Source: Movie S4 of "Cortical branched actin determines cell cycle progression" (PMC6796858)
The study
The authors use human MCF10A cells (immortalised, untransformed breast epithelial cells) to test whether actin networks made by the Arp2/3 complex, which also drive lamellipodia, are involved in cell cycle progression.

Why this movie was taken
To follow migration and cell cycle phase together in single living cells. A stable MCF10A clone carries the FUCCI reporters: Cdt1 fragment in red (G1) and GFP-Geminin fragment in green (S-G2), overlaid on phase contrast. From the text and matching figure, cells are in intermediate growth factor (1% serum plus 4 ng/mL EGF), with no genetic perturbation mentioned. Three panels side by side each appear to follow one cell: red arrow (probably the tracked cell), red line (trajectory), yellow number (G1 duration, timed from cytokinesis to the red-to-green switch). 20× objective, one image every 5 min; printed clock 0 to 895 min. Scale bar probably 30 µm, as in the matching figure.

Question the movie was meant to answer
How does each cell move during G1, how long does its G1 last, and is there any relation between the two?

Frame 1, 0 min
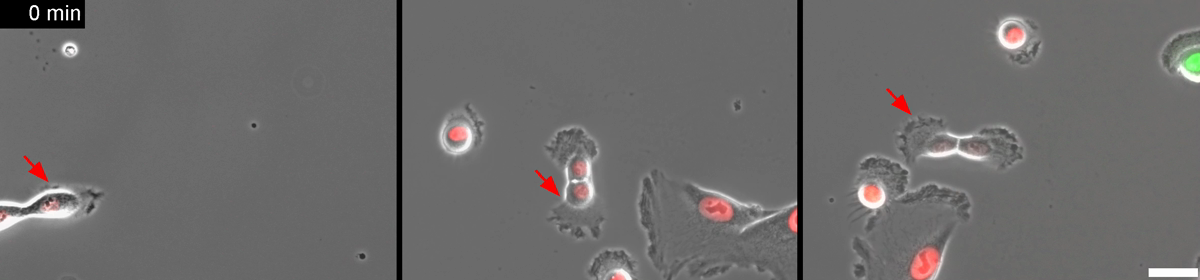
These MCF10A breast epithelial cells each carry two systems that the experiment compares: a crawling machinery and a cell cycle clock. At the cell edge, the Arp2/3 complex nucleates branched actin that pushes out lamellipodia. In the nucleus, ubiquitin ligases set the FUCCI readout. APC/C destroys Geminin from late mitosis through G1, while the Cdt1 fragment builds up until SCF-Skp2 removes it around S-phase entry. In intermediate serum and EGF, cells probably differ in how quickly they commit to S phase, so following each one from birth can show whether G1 migration relates to G1 length.

The marked cells are newborn daughters, still joined to their sisters at a narrow waist late in cytokinesis. Their Cdt1 signal is weak, especially in the right-hand pair, as expected when the reporter has only begun to accumulate. In the middle and right pairs, each sister already spreads a ruffled lamellipodium away from the division plane, so protrusion resumes before separation is complete; the left daughter has only a small ruffle at its far end. Nearby, well-spread cells hold strong nuclear Cdt1, excluded from what are probably nucleoli, and are further into G1. One Geminin-positive neighbour is in S-G2, so the population is unsynchronised.

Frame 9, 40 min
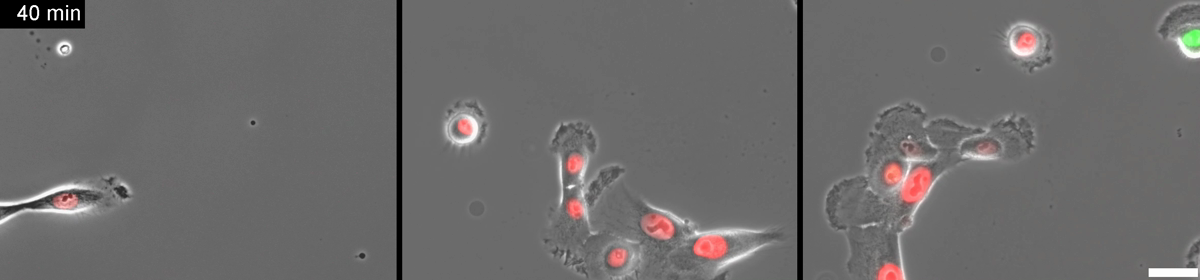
The daughters are now separating by crawling in opposite directions, their lamellipodia supplying traction against the remaining bridge. In the middle pair the waist has stretched into a thin link with a bright central dot, probably the midbody; whether abscission is complete cannot be told. The right pair draws apart faster and flattens, its marked daughter spreading a broad lamellipodium. The left daughter, still tethered by a long process, keeps only a small end ruffle and barely advances, so the three already differ in protrusion.

Their cell cycle clocks are also staggered. Nuclear Cdt1 has strengthened in the middle daughters, consistent with early G1 accumulation, but remains faint in the right pair.

Neighbours move too. Beside the right pair, a rounded cell flattened within about 15 minutes and now touches the marked daughter. Its orange nucleus suggests Cdt1 and Geminin overlap, probably near G1/S. Such contacts could steer the marked cells' migration.

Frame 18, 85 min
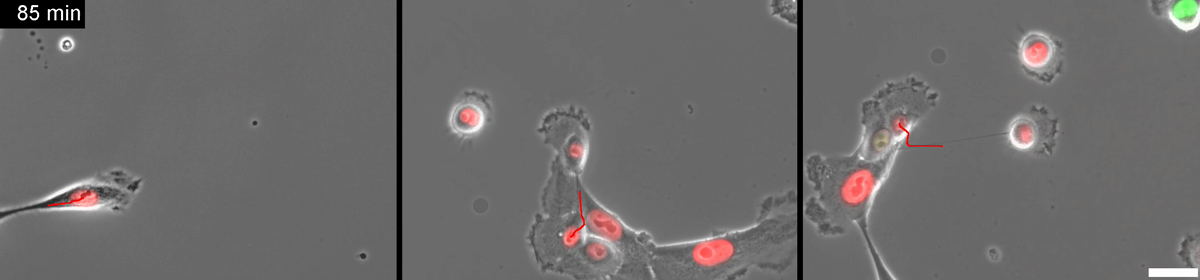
The neighbour touching the right-hand marked daughter is entering S phase: its Cdt1 fades between about 60 and 80 minutes while weak Geminin persists. This supports the earlier G1/S reading and fits Cdt1 destruction outpacing slow Geminin build-up. The cell is in contact with partners throughout, so losing neighbours is not needed for this switch. The marked daughter has only just begun G1, with Cdt1 still modest but rising.

Beside it, the strongly Cdt1-positive cell abruptly withdraws the sheet reaching toward the sister between 70 and 80 minutes. The sister, left isolated, rounds up, probably because adhesion is lost and contractility pulls it in. Only a thin thread remains, either a retraction fibre or the remnant of the division bridge. The marked daughter, almost stationary between 40 and 60 minutes, then advances behind its lamellipodium.

The middle daughter crawls away from its sister into a group of G1 cells as a neighbour's nucleus also approaches, so contact may limit its later migration. The left daughter now advances slowly but steadily behind a small ruffle, its Cdt1 strengthening. No marked cell shows Geminin; all remain in G1.

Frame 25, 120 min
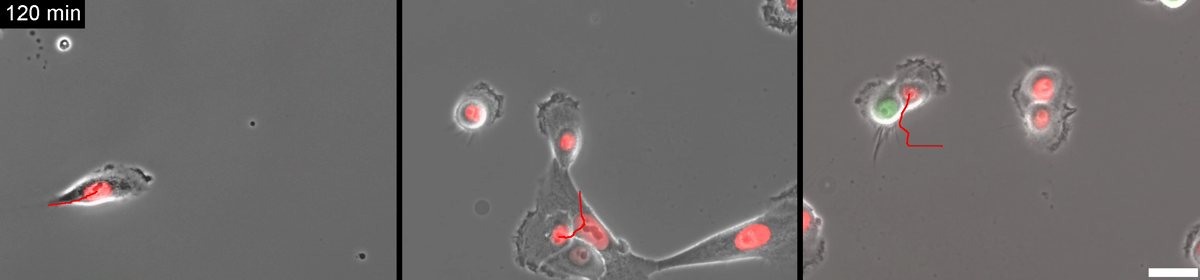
The S-phase neighbour in the right panel completes its reporter switch: residual Cdt1 disappears and Geminin climbs from about 95 minutes. At the same time it loses its other partner. The large Cdt1-positive G1 cell crawls away behind a broad lamellipodium, drawing their contact into a thin tether by 100 minutes that is gone by 110. The S-phase cell then rounds, leaving retraction fibres, but stays attached to the marked daughter. That daughter advances roughly 20 µm, still in G1, so partners at different cycle stages can remain together.

In the middle panel, the small neighbour packed against the marked daughter is also losing Cdt1, down to roughly a quarter of its 50-minute level by 120, while the marked nucleus beside it does not fade. Bleaching is therefore unlikely; it is probably near G1/S, although no Geminin shows yet. The middle daughter itself barely moves among its neighbours, in keeping with contact limiting migration.

The right daughter's sister re-forms contact: lamellipodia from it and the nearby G1 cell meet around 100 minutes, and the two then flatten as a pair, consistent with adhesion promoting spreading.

The left daughter loses its long rear process, mostly between 100 and 110 minutes, and its body shortens and widens as it moves forward, probably because rear tension was released. All three marked cells remain Cdt1-positive without visible Geminin.

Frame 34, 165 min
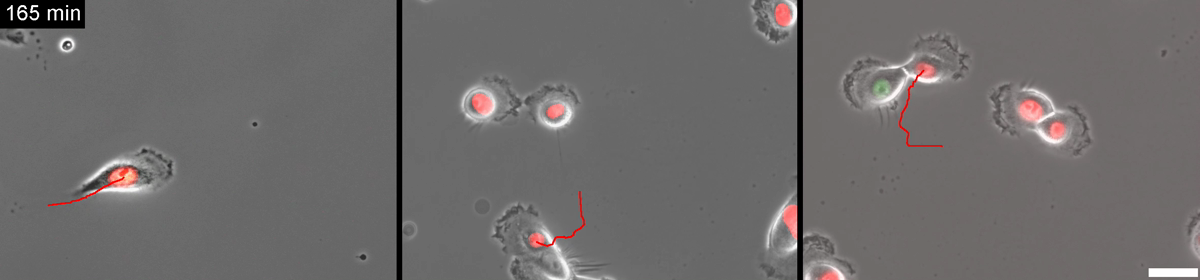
The middle group is coming apart as its members pull in different directions. The upper cell, probably the marked daughter's sister, detaches by 130 minutes, leaving a long thread that could be a retraction fibre or bridge remnant. It rounds up, then meets another G1 cell through facing lamellipodia by 165. Between 140 and 150 minutes the large, spread G1 neighbour rapidly loses its long process and rounds its rear, probably as adhesions fail under contractile tension. The marked daughter keeps one contact but shifts away behind an outward lamellipodium, consistent with crowding having held it back. Its remaining partner, the small neighbour, loses its last visible Cdt1 by about 155 minutes while still attached, so it has probably crossed G1/S without detaching.

The left daughter's small ruffle broadens into a fan as it advances about 15–20 µm, a more polarised, persistent form of crawling. In the right panel, the S-phase cell respreads and protrudes opposite the marked daughter, narrowing their contact to a strained neck. Its Geminin looks dimmer, probably because the nucleus flattened. The sister's pair stays joined while turning.

All three marked daughters remain Cdt1-positive. The left nucleus turns orange at 165 minutes as some Geminin signal appears over unchanged Cdt1; one frame cannot separate a true onset from display flicker.

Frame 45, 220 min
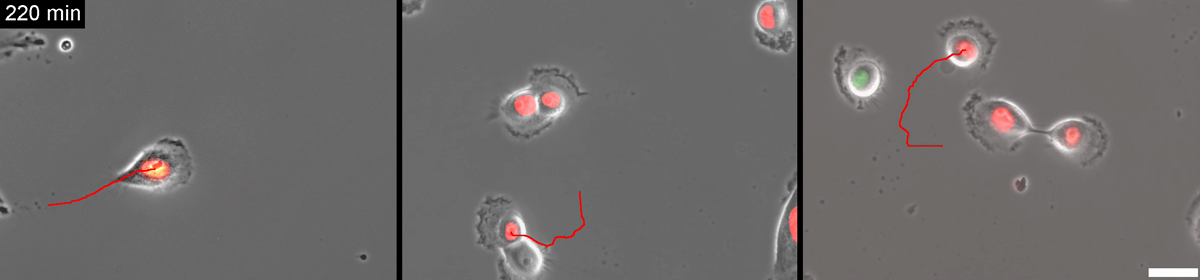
The left daughter is probably nearing S phase. Its Cdt1-positive nucleus turns yellow more often and more strongly, as expected when Geminin starts to escape APC/C before Cdt1 is lost. The Geminin signal flickers between frames, partly an imaging effect, but trends upward to 220 minutes, while Cdt1 persists and the switch is incomplete. The cell has kept crawling, about 20 µm on a nearly straight path behind its broad lamellipodium.

In the right panel, the smaller cell of the sister's pair also begins to show faint Geminin over undiminished Cdt1, from about 195 minutes, while its partner shows none. It is still joined to that partner, so APC/C is probably already weakening before the pair separates. Opposing lamellipodia meanwhile stretch their contact to a thin link.

The right daughter breaks free of its S-phase neighbour. Their neck becomes a thread by 185 minutes and is barely visible by 200. The daughter moves fastest between 175 and 185 minutes, then slows, suggesting rear tension was released; both cell bodies round, but the daughter keeps its protrusive crescent.

The middle daughter shifts about 15 µm, still touching the neighbour that had lost its Cdt1 and shows no visible Geminin. The upper pair merges into a compact doublet. The middle and right daughters remain in G1.

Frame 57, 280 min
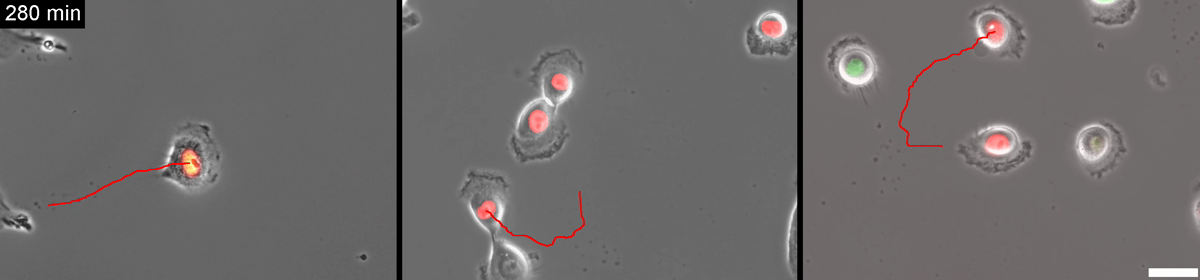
The smaller cell of the right panel's lower pair crosses G1/S as it loses its partner. Its faint Geminin predates the break; the link is a thread at 225 minutes and gone by 230, both cells shorten and round, and the smaller one leaves retraction fibres. Its Geminin then looks stronger from 240, although the older S-phase cell brightens in the same frame, so imaging contributes. Its Cdt1 fades from about 240 and little remains by 280, as expected when SCF-Skp2 destroys Cdt1 while Geminin is spared from APC/C. Detachment therefore precedes Cdt1 loss but not the start of Geminin accumulation, so it probably did not initiate the transition. Because the pair had turned, this may be the marked daughter's sister or the older G1 cell.

The left daughter still has both signals without losing Cdt1, a far slower exchange, so overlap alone does not date its S-phase entry. Its rear tail shortens and the cell broadens by 280.

In the middle panel, opposing lamellipodia stretch two contacts to narrow necks: the marked daughter's with its Cdt1-negative neighbour and the upper doublet's. All three marked cells advance roughly 20 µm; the middle and right remain clearly in G1.

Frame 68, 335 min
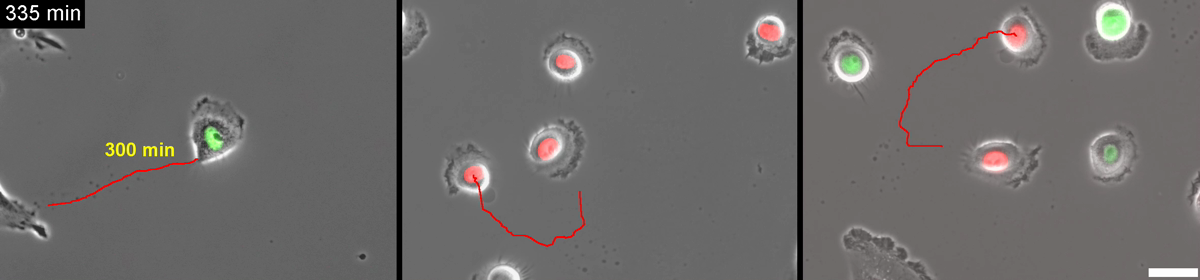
The left daughter now completes its G1/S reporter switch. Cdt1 still contributes clearly at 300 min, fades through 315–325 and is nearly gone by 335, while Geminin remains, as expected when SCF-Skp2 destroys Cdt1 and APC/C is off. The 300 min G1 call therefore falls early in the visible Cdt1 loss, after a long overlap of both reporters. The cell keeps its lamellipodium and moves on, so entering S phase does not stop protrusion.

The middle daughter loses its last contact by 300 min: the strained neck is only a thread at 290. It advances quickly during release, then slows, rounding its rear while keeping a lamellipodium. The upper doublet's link thins and breaks between 325 and 335; both bodies shorten, and the lower cell's protrusion shifts sideways, suggesting the link had helped orient it. Both retain Cdt1.

In the right panel, the small S-phase cell now shows only Geminin, while the marked daughter crawls on about 15 µm, still in G1.

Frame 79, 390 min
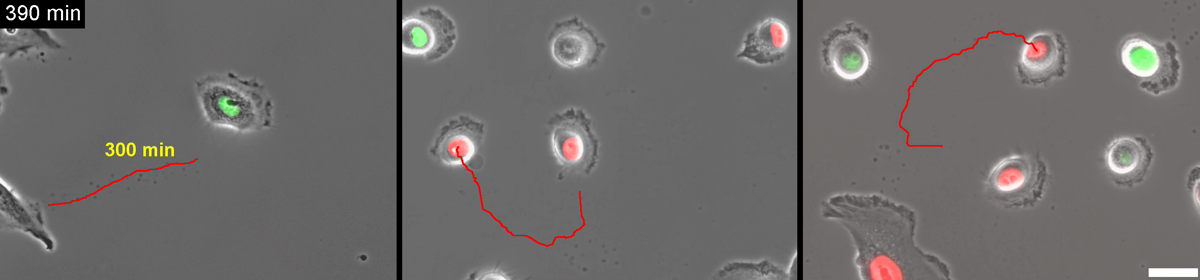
The middle panel's upper cell probably crosses G1/S, with Cdt1 dropping abruptly: steady to 355 min, it is falling by 365, roughly halved at 370 and gone by 375–380, while the neighbours keep theirs, so bleaching is unlikely. Geminin is not yet visible, either because SCF-Skp2 outpaces reporter build-up or because weak Geminin falls below display. The cell separated from its partner about 30 minutes earlier, but the former partner remains in G1, so release is not a sufficient trigger; and two other neighbours began this transition while still in contact, so it is not a necessary one. If this is the marked daughter's sister, the two have diverged, since that daughter is still Cdt1-positive.

The left daughter stays Geminin-positive and moves another 20 µm or so, veering off its former line as its lamellipodium reorients, so S-phase cells remain motile. The middle and right daughters, still in G1, travel about 20 and 15 µm, the right one curving as its protrusive crescent leads the turn. The right panel's small S-phase cell shows no rise in its weak Geminin, while a large, well-spread G1 cell crawls in behind a broad lamellipodium.

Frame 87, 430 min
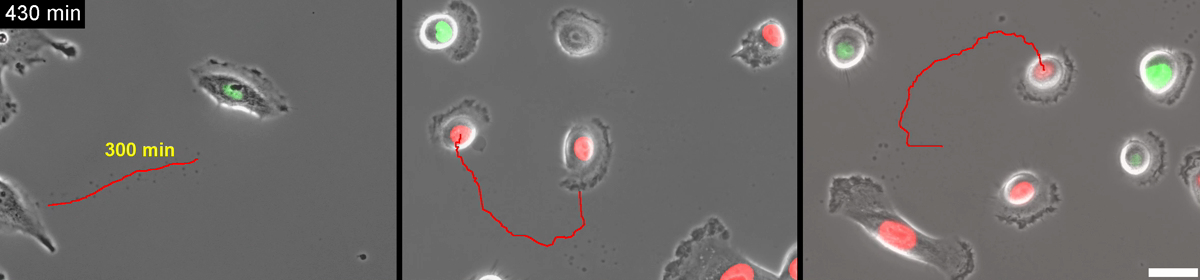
The left daughter, now in S phase, loses some of its directed movement and changes shape: its fan becomes a spindle with protrusions at both ends, and it advances only about 10 µm. Geminin persists. In the right panel, the large G1 neighbour shows a related polarity change, faster. Its broad lateral sheet collapses between 395 and 405 min, then a second lamellipodium grows at the opposite end, leaving the body stretched between two fronts. Contractility probably withdrew the sides while branched actin sustained both ends. Such bipolar shapes therefore occur in G1 too and need not reflect S-phase entry.

The right daughter curves on, about 15 µm, as its Cdt1 appears to dim toward 430 min while nearby G1 nuclei stay bright. Without visible Geminin, this is only a possible approach to G1/S. The middle daughter, still Cdt1-positive, slows to about 8 µm over the interval despite keeping a lamellipodium and having lost its contacts, so crowding cannot explain every slowdown, and a G1 cell here moves no faster than the S-phase left daughter. The middle panel's upper cell still lacks both signals, consistent with slow Geminin build-up after Cdt1 loss.

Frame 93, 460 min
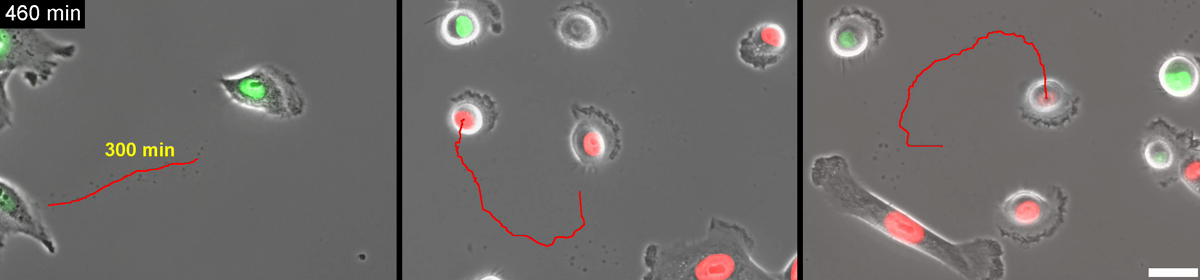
The strongly Geminin-positive cell in the right panel loses its lamellipodium and rounds, leaving retraction fibres. This could be pre-mitotic de-adhesion, but Geminin remains concentrated in the nucleus, so nuclear envelope breakdown is not evident and simple detachment is possible. Nearby, a weakly Geminin-positive cell enlarges its lamellipodium and meets a G1 cell's advancing edge at about 455 min, another contact across cycle phases.

The bipolar G1 cell lengthens from roughly 100 to 135 µm, its middle narrowing, because two opposing fronts keep pulling without either winning. In contrast, the left daughter resolves its spindle into a pointed rear and broader front, so S phase does not lock it bipolar. Its Geminin jump at 460 min coincides with one in its neighbours, so imaging probably contributes.

The right daughter moves about 15 µm with dim but persistent Cdt1, so G1 exit remains unproven. The middle daughter turns and resumes slow movement, about 10 µm, still in G1.

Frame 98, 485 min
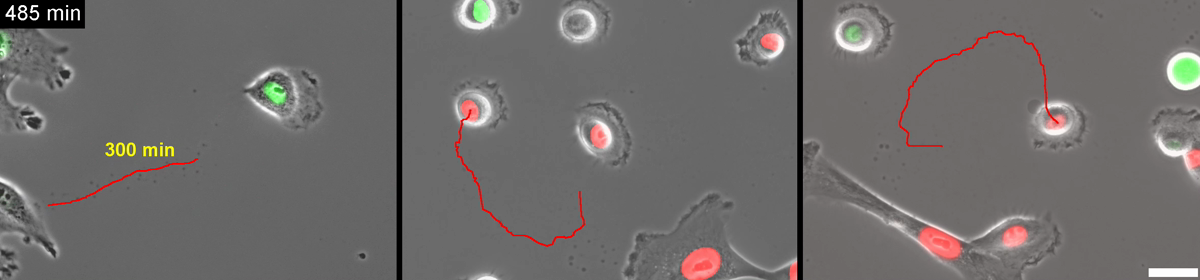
The strongly Geminin-positive cell in the right panel enters mitosis. Geminin stays nuclear until about 475 min, then spreads through the whole rounded cell by 480, as expected when the nuclear envelope breaks down. This confirms that its earlier rounding was pre-mitotic de-adhesion, and Geminin is not yet falling, so the reporter has not yet visibly been degraded by APC/C.

The bipolar G1 cell meets the nearby G1 cell, front against lamellipodium, at about 465–470 min. The smaller cell's other edge withdraws, leaving retraction fibres, and it flattens against its partner by 480. The bipolar cell's body shifts about 25 µm toward the contact while its opposite arm thins, so the new adhesion probably tips the tug-of-war.

The right daughter reverses the sense of its curve, moving about 15 µm, and its Cdt1 recovers somewhat, so the earlier dimming was probably not G1 exit. The middle daughter, also still in G1, drifts only about 5–7 µm. The left daughter, in S phase, keeps its pointed rear and advances nearly 15 µm.

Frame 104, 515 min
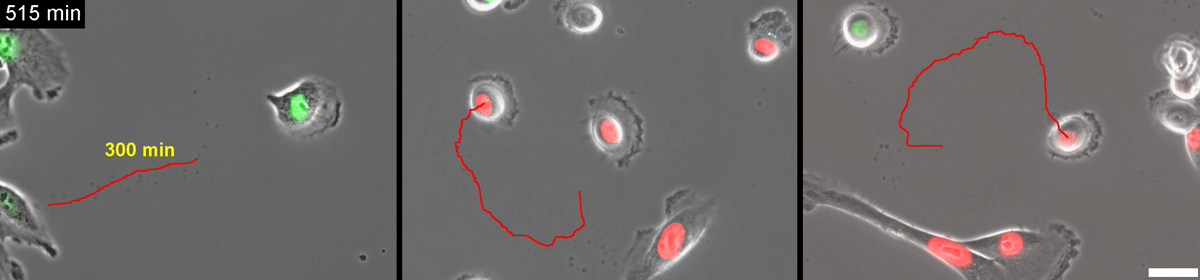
The strongly Geminin-positive cell in the right panel divides, giving a nearly complete mitosis. Geminin still fills the rounded cell at 505 min. By 510 it is gone and the cell is pinched in two, as expected when APC/C-Cdc20 destroys Geminin at anaphase onset, just before furrowing. Nuclear envelope breakdown to cleavage thus takes roughly 30–35 min. By 515 the daughters remain rounded, with no visible Cdt1, resetting the reporter as the marked cells had it at birth.

The large, well-spread G1 cell in the middle panel collapses its broad sheet into a spindle between 500 and 505 min, while its nucleus jumps roughly 10 µm away from the neighbour it had been joined to. This sudden recoil suggests the contact failed under tension; small lamellipodia soon persist or regrow at its flank.

The bipolar cell's partner broadens its outer lamellipodium, so contact has not stopped its protrusion. The marked middle and right daughters, still in G1, each move about 10 µm; the left, Geminin-positive, moves about 15 µm.

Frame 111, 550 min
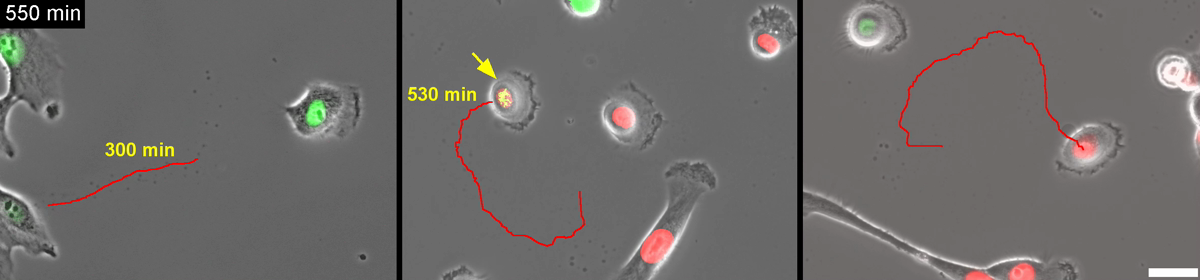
The middle daughter is now approaching or crossing G1/S. Only Cdt1 is visible through 525 min; Geminin appears over it at 530, the scored G1 end, as expected once APC/C is off. The signal goes from nothing to full brightness in one 5-min step, and the panel's upper cell, without visible Geminin since it lost Cdt1, does the same in that frame. A display or exposure change therefore sets the apparent onset, and Geminin may have been rising unseen earlier. Cdt1 persists through 550, so reporter exchange is incomplete.

Up to their scored switches, the left and middle daughters covered roughly 100 µm in 300 min and 175 µm in 530 min, similar average speeds. The left path was straighter, so if migration relates to G1 length, persistence may matter more than speed. Two cells cannot establish this.

The right daughter remains in G1, flattening and broadening its lamellipodium. The bipolar cell's partner loses its outer lamellipodium by 525, leaving retraction fibres; the pair's nuclei then shift about 15–20 µm, suggesting that its anchorage failed. In the middle panel, the recoiled G1 spindle repolarises, extending a long arm tipped by a fan.

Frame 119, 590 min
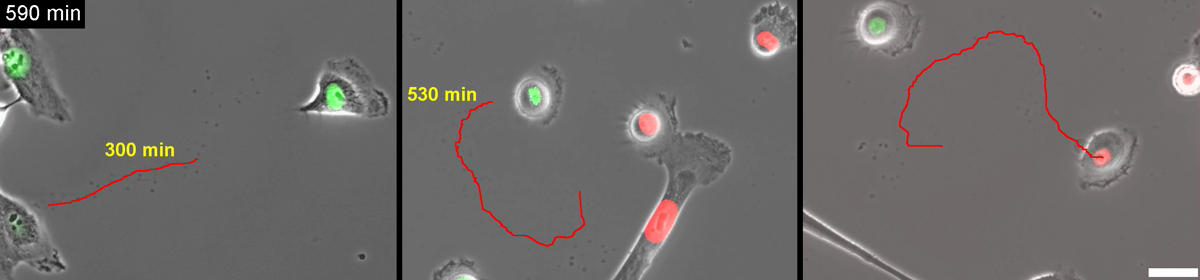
The middle daughter completes its G1/S reporter switch: Cdt1 still overlaps Geminin at 555–560 min but is essentially gone by 565–570, leaving Geminin alone, as expected once SCF-Skp2 becomes active. The visible overlap lasts about 30–35 minutes, but only as a minimum, because the display step at 530 hides when Geminin began to rise; it cannot be compared directly with the left daughter's long overlap. Two other G1 nuclei show brief Geminin specks in the same isolated frames, probably threshold noise, so I do not read them as approaching S phase. Now in S phase, the middle daughter moves about 20 µm, turning toward its lamellipodium.

In the middle panel, the spindle-shaped G1 cell's fan meets the neighbouring G1 cell's lamellipodium by 585 min. That neighbour then withdraws its opposite side, leaving retraction fibres, and rounds up toward the contact, while the fan broadens. A new adhesion bearing traction could explain both its shift and its rear release.

The right daughter remains Cdt1-positive and advances about 10–15 µm behind its lamellipodium, so it has already outlasted both scored G1 phases. The left daughter, still Geminin-positive, moves about 15 µm.

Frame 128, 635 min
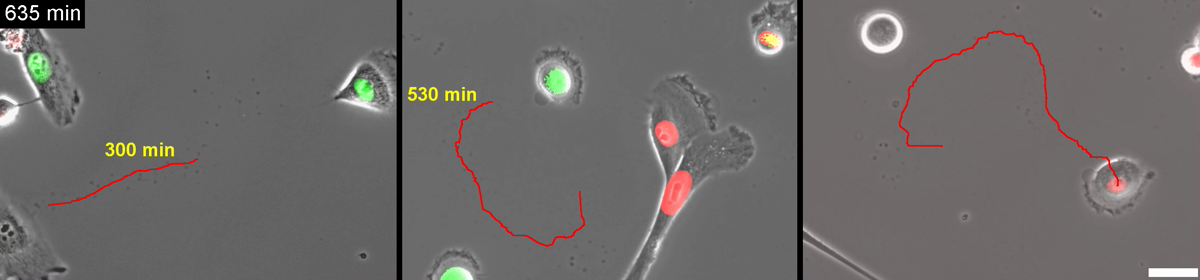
The right panel's S-phase cell, once attached to the marked daughter, probably enters mitosis, about 9 hours after it lost Cdt1. Geminin remains nuclear at 610 min; by 615–620 the cell has rounded, its remaining spread edge is gone and the signal has vanished. It has not furrowed by 635, so nuclear envelope breakdown diluting a weak reporter below visibility is likelier than anaphase destruction, which coincided with cleavage in the earlier division.

In the middle panel, the G1 cell that had rounded toward the spindle-shaped cell respreads quickly, mostly by 600 min, and extends a broad lamellipodium beside its partner's fan. The spindle cell's nucleus moves just over 20 µm toward it, so the pair now protrudes roughly in parallel, as expected if adhesion aligns their fronts. The respreading cell's Geminin specks at 600–605 disappear by 610, so it stays in G1.

The right daughter turns and travels about 20 µm, still Cdt1-positive without visible Geminin. The left and middle daughters, both Geminin-positive, each move about 15 µm, still motile in S-G2.

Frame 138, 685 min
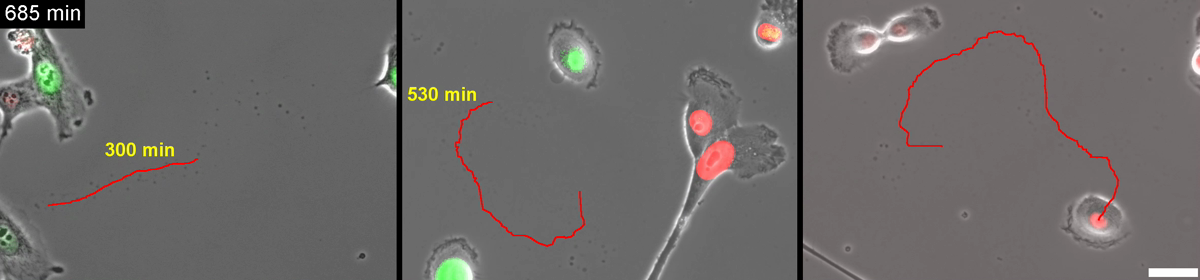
The cell that rounded in the right panel has now divided, confirming that its earlier Geminin loss marked mitotic entry. It is still round at 635 min but cleaved by 645, about 30 minutes after the reporter vanished. This cell lost Cdt1 at roughly 60–85 min, so its S-G2-M took about 9.5 h, and it kept crawling slowly for much of that time. One daughter is already ruffling at its outer end; both then spread lamellipodia away from the narrow waist, and faint Cdt1 appears, repeating the birth sequence of the marked cells.

In the middle panel, the G1 pair advances together. The spindle cell's nucleus moves about 30 µm, more than its fan, so the body is catching up with its front while the long rear persists. The partner's lamellipodium collapses and regrows repeatedly, yet its nucleus still advances about 20 µm, suggesting its neighbour helps carry it.

The right daughter turns again and travels about 25 µm, still Cdt1-positive. The middle daughter flattens and moves about 20 µm, while the left is leaving the field; both remain Geminin-positive. A spread neighbour in the left panel shows weak Geminin again from about 665 min; it had shown it before and the whole panel brightens in that frame, so this is imaging rather than S-phase entry.

